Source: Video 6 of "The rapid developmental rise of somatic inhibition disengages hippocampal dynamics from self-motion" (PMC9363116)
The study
The authors use two-photon calcium imaging in non-anaesthetised, head-fixed mouse pups aged 5 to 12 days (P5-P12) to follow how neuronal activity in hippocampal area CA1 relates to the pup's own spontaneous movements during development.

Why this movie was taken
It is the third of three example recordings from P12 pups, each centred on the onset of a complex movement (a movement period of at least 2 s, as opposed to a brief twitch). Neurons express the calcium sensor GCaMP6s (grey scale, brighter when calcium rises) from a virus injected at birth; the exact mouse line for this clip is not given. CA1 is viewed through a glass window implanted the same day, with fields chosen in the pyramidal cell layer (stratum pyramidale). Single panel, 200 x 200 pixels; the stated field is 400 x 400 µm (2 µm per pixel). Acquired at about 9 Hz, played at 2x speed; many file frames are repeats. No clock or scale bar is seen in the first and last frames. According to the caption, an M in the upper-left corner marks the movement.

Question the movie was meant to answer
How does calcium activity in CA1 neurons at P12 compare before, during and after a spontaneous complex movement?

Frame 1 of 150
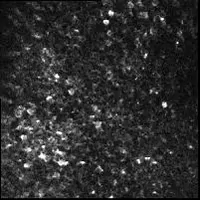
The CA1 pyramidal layer of this P12 pup is a sheet of tightly packed excitatory neurons, held in check by local GABAergic interneurons whose axons wrap pyramidal somata. When a neuron fires, calcium enters through voltage-gated channels and GCaMP6s brightens within a few hundred milliseconds, then fades over a second or more, so brightness is a smeared record of recent spiking. In younger pups, other work shows that twitches and limb movements send sensory feedback through entorhinal cortex that excites CA1. During the second postnatal week perisomatic inhibition matures, so the same movement could now recruit, spare or silence these cells. The recording tests which, around a movement lasting at least 2 s.

No M is shown, so the pup is probably still at rest. Activity looks sparse and scattered: a minority of somata are bright, several clustered in one part of the layer, while most of the sheet is dim. A few cells appear as rings, as expected when GCaMP6s fills the cytoplasm but is excluded from the nucleus. One frame cannot separate cells that have just fired from cells with strong expression or uneven focus; only rises and decays over time will show that.

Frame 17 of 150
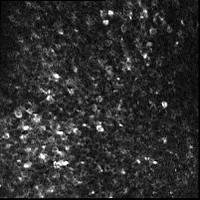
The resting CA1 network is changing which neurons are active, one cell at a time rather than as a synchronous burst. With no M shown, this firing is probably driven by internal hippocampal and entorhinal input rather than by feedback from movement. A soma near the middle of the field lights up as a ring and stays bright. Several cells in and beside the active cluster follow at different moments, including one that appears late next to a bright group. Meanwhile a few early bright cells fade, such as the dim group above the cluster. The staggered onsets argue against a shared drive or a focus shift, and the rings that persist fit GCaMP6s outlasting a short spike burst.

Other somata, including the pair near the top, stay bright throughout, so they probably reflect strong expression or high resting calcium rather than a recent spike. The changing cells therefore give the pre-movement baseline: sparse, asynchronous firing.

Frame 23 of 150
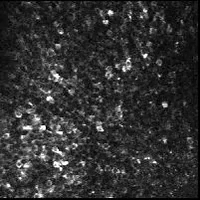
The CA1 network is recruiting more cells in a short span, so the pre-movement baseline includes loosely coordinated activity as well as the one-cell-at-a-time firing I described before. Calcium builds over successive frames in a group right of and above the middle of the field, where a soma becomes a clear ring beside brightening neighbours. A new ring appears next to a bright soma in the active cluster, and a row of faint rings lights up below the middle, well away from that cluster. Almost every clear change is a rise, and the number of discernible bright spots grows by about a fifth, while overall brightness climbs only slightly.

Near-coincident rises in separate places suggest a partly shared excitatory input, perhaps from CA3 or entorhinal cortex, reaching a subset of cells while most stay dim. Local inhibition may limit how many join, though this recording does not test that. No M is shown, so the caption gives no sign that movement drives these rises. A slight focus change could sharpen some rings, but it should also have blurred others, and almost no cells dimmed.

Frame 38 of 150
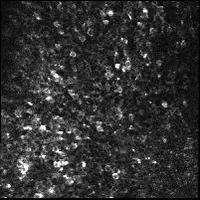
The CA1 network hands activity from one small group of cells to another, and the partly coordinated rise of the last interval does not grow into a population-wide burst. In the active cluster, calcium builds over several frames in a tight knot of neighbouring somata, whose rings merge into one bright patch, and a separate soma nearby brightens earlier and stays bright. Elsewhere, isolated cells switch on at different moments: a clear ring in the previously dim upper-left part of the layer, and a soma beside the group above the middle. In the row of rings below the middle, one cell strengthens while others fade.

Rings that were sharp before also dim, as expected when firing stops and calcium is cleared. The knot may share local excitatory input, though overlapping somata and neuropil could exaggerate their synchrony. Still without an M, this turnover extends the pre-movement baseline: ongoing activity in changing subsets, probably internally driven.

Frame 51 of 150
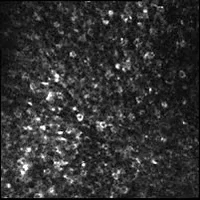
The CA1 network recruits a new, scattered set of cells faster than earlier ones fade, so the active set widens again without becoming a burst. Calcium first builds in the pair of somata just below the middle, which becomes a small group of rings, and in a ring beside a bright soma right of and above the middle. A previously dim cell between that pair and the active cluster then lights up quickly as the sharpest ring in the field, and fainter rings appear near the right and lower edges. A patch along the upper border of the active cluster also strengthens. Meanwhile the ring below the middle dims, but the tight knot and the upper-left ring stay bright, so their neurons have probably kept firing or have not yet cleared their calcium.

Rises outnumber falls at least two to one, and the late onsets fall close together in distant places, again suggesting weak shared excitation that brings only a subset of cells to threshold. A small shift in depth could sharpen several rings at once, but long-bright somata stay in place and few cells are lost. No M is shown, so this still reads as baseline.

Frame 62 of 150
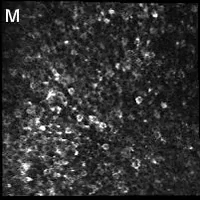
The pup has just started its complex movement: M appears at the end of this interval, and CA1 enters it in its most active state so far, with more cell-sized bright spots than at any earlier point though still no synchronous burst. Most new activity precedes M. Calcium builds progressively in a soma right of the middle, which becomes one of the clearest rings, and in a larger ring below it. A small group in the active cluster also strengthens. Shortly before M, a soma joins the pair just below the middle and another ring lights up beneath them. Since GCaMP6s lags spiking, these cells were firing before the marked onset, probably through internal drive.

The image first jumps slightly a few frames before M, so the pup may already have been moving a little, and some late rings, such as those near the top, may reflect a change of depth. One ring above the sharp ring brightens further as M appears, too little on its own to indicate a movement response. Any excitation or inhibition from movement feedback must be judged later.

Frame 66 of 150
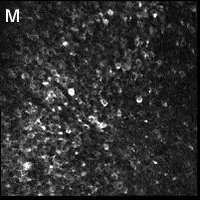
At movement onset, CA1 responds with strong activity in only one or two cells, while most of the sheet stays dim or gets dimmer. The soma above the formerly sharp ring brightens steadily until it looks filled, so its small rise at M was the start of a real transient. Firing probably began around M, and out-of-focus light from its bright cytoplasm could hide the dark nucleus. A new ring also appears near the middle, and the pair of somata below it stays bright.

Meanwhile the formerly sharp ring and the large ring toward the lower edge disappear, and fine signal across the active cluster thins. Movement-recruited inhibition could stop these cells firing, but calcium already inside should fade gradually. The tissue also shifts and cell outlines change, so a focus change probably explains part of the loss, and perhaps the new ring. Feedback from movement has not produced a population burst so far; whether it silences CA1 needs later, steadier frames.

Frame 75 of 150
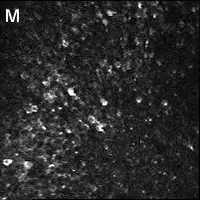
During the movement, CA1 activity falls across most of the layer while a few individual neurons keep activating, so movement feedback is accompanied by a net loss of active cells rather than a population burst. Many more cells dim than brighten: the number of discernible bright spots drops by about a third from its level just before M, and background brightness falls by about 15%, in the active cluster and in the rest of the field alike. Against this, a soma at the field's edge in the active cluster goes from a faint ring to one of the brightest in the field over a few frames, and a pair above it strengthens into clear rings. Both rises are progressive and local, which favours real calcium transients. The ring near the middle keeps brightening across shifting frames, so it too is probably a real transient. A distant cell right of the middle only flickers as the tissue moves.

Inhibition recruited by the movement could stop many cells firing, as could withdrawal of excitation, with calcium then clearing. But distorted cell outlines show that the tissue is moving and blurring, so part of this broad loss may be optical and cannot yet be counted as silencing.

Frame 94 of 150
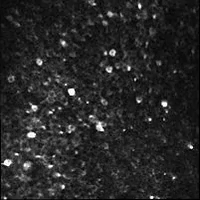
CA1 comes out of the movement with most of the layer still dim and a new scattered subset of neurons active, and M disappears near the end of the interval. While M is still shown, the edge soma in the active cluster goes from ring to filled, the distant cell right of the middle brightens strongly, and a ring forms above the middle. Late in the movement, faint rings appear above it, in the upper-left part of the layer, near the left edge, and in the active cluster. All four strengthen as M goes, and the cluster cell rises fastest, becoming nearly filled. Elsewhere weak cells continue to fade, and the background drifts slightly lower.

Because GCaMP6s lags spiking, these cells began firing before the movement ended. Their activity could reflect delayed sensory feedback, waning inhibition or continuing internal drive; some could themselves be inhibitory interneurons, which this label does not distinguish. The soma at the middle fades gradually to a dim ring, as expected from calcium clearance. As the tissue steadies, these selective rises show that CA1 is not uniformly silenced, yet the many cells lost during the movement do not come back with the focus, and still no population burst follows it.

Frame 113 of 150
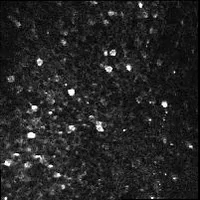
After the movement, CA1 settles into a quieter state in which few cells change at all: the neurons recruited around the end of M stay bright, a few more join them, and no delayed population burst appears. The cluster cell that had become nearly filled as M went stays filled throughout, as does the soma between the cluster and the middle, so these neurons are probably firing repeatedly rather than showing the tail of one brief burst, although saturated display could hide a slow decay. A faint ring at the inner side of the active cluster brightens within a few frames and stays bright, and somata above and to the right of the middle strengthen more slowly. Meanwhile rings near and right of the middle sink toward the background, gradually and in steadier tissue, which fits calcium clearance after firing stops.

The rest of the layer remains dim, with many fewer discernible bright cells than before the movement. A selective set of persistently active neurons above a quiet sheet would fit inhibition outlasting the movement, especially if some of them are interneurons, but weaker excitatory input would look similar.

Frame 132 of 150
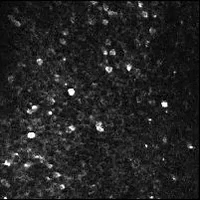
After the movement, CA1 stays in a low-activity state, with a few weak onsets among continuing decays and still no population burst. A faint ring appears below the active cluster, near the lower edge, and persists. Soon afterwards, faint rings emerge near the top of the layer and above the upper pair right of the middle. Late in the interval, calcium begins to rise in a dim soma touching a long-bright cell in the active cluster. Meanwhile the ring at the left edge and the right-hand cell of that upper pair fade gradually, as expected from calcium clearance, and the filled cells in and beside the cluster remain bright.

The separate onsets probably reflect weak internal drive reaching different cells, so the network is not wholly silent. Turnover is nevertheless far below that before the movement: only a handful of cells change over a span in which dozens did, and fewer weak cells are visible than just after M. The tissue is now steadier than at any earlier time, so motion does not explain this quiet; lower excitability or reduced input could, with slow baseline drift or bleaching as a smaller caution.

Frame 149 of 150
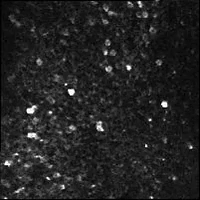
The CA1 network ends the recording still quieter than before the movement: a few cells activate at different moments while others decay, with no delayed burst and no recovery of the many weakly active cells. The soma touching a long-bright cell in the active cluster turns its late rise into the strongest transient of the interval and then stays bright, confirming real firing. The ring above the upper pair strengthens gradually, and a new ring emerges later on the right side of the layer. Meanwhile the left-edge ring and the right-hand cell of the pair fade as calcium clears.

A streak near the lower edge brightens over several frames while the tissue stays still, so it is probably calcium rising in an elongated cell or process. An extension beside a bright soma appears more abruptly and is harder to read.

Across this recording, movement does not synchronise CA1; activity that was widespread and changing before M gives way to a small bright set above a quiet layer. That would fit maturing perisomatic inhibition limiting pyramidal firing, but reduced excitation could look the same, and calcium alone cannot separate them.

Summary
CA1 pyramidal cells fire when excitation from entorhinal cortex, CA3 and neighbours overcomes local, still-maturing inhibition; GCaMP6s reports this firing as slowly decaying calcium. About every second file frame is a repeat, leaving 80 distinct images, roughly 9 s at 9 Hz.

- Frames 1-61 (no M): Scattered cells and small groups take turns. Loosely coordinated rises near frames 23 and 51 widen the active set, and cell-sized bright spots increase from about 100 to a peak near 140 just before M. None becomes a population burst.
- Frames 62-89 (M; 15 distinct images, about 1.7 s, so the label may not span the whole movement): Many more cells dim than brighten, and spots fall below 90. A few somata brighten strongly. Tissue motion makes the earliest losses unreliable.
- Frames 90-149: The cells recruited around the end of M mostly stay bright, a few join, and the rest of the layer remains dim. Spots fall to about 60, with little turnover.

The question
Before movement, CA1 activity at P12 is widespread, asynchronous and changing. During movement it falls across the field without any burst, and it stays low for the rest of the clip. The loss outlasts the motion, and the dim mosaic of somata remains visible afterwards, so a lasting loss of focus is unlikely.

Companion recordings support this reading. In a P5 pup, a twitch is followed by rises almost everywhere and a doubling of field brightness, as expected from feedback excitation. In both other P12 clips the field dims during or after M; one of them shows this same field, and there the signal partly recovers late, which argues against bleaching as the main cause. In that clip, as here, the fall begins near M; in the third it follows M after a local burst of a few cells.

This fits net suppression, or disengagement, of most cells. In adult rats, somatosensory stimulation mainly inhibits CA1 units, with GABAergic hyperpolarization of most pyramidal neurons (PMC10217913). Calcium alone does not show whether inhibition rises or excitation falls here. Three clips do not give an effect size; averages aligned to movement onset are needed.

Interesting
1. The same bright cells after two movements. The soma between the active cluster and the middle fills at M and stays filled to the end, about 5 s, longer than one brief transient should last, although display saturation hides any slow decay. It, the distant cell right of the middle and an upper-left cell also brighten around or after M in the other recording of this field. They could be interneurons: in adult CA1, parvalbumin and somatostatin interneurons become more active with running speed (PMC10808551). Confidence: high that some cells recur, low on identity. Test: label interneurons in a second channel and silence them during movement.

2. Loss of weak and diffuse signal. Fine signal between somata falls with the number of weakly active cells. Dendrites and axons may be less active, or there may be less out-of-focus light from somata. Confidence: moderate that it falls, low on source. Test: a calcium-independent reference label, with afferent and interneuron axons imaged separately.

3. A process that lights up late. The streak near the lower edge brightens over several images in still tissue, and one in the same place brightens during the other movement of this field and stays bright after it, so it is probably an active elongated cell or process and not a focus effect. Confidence: moderate. Test: image several depths and trace it to its soma.

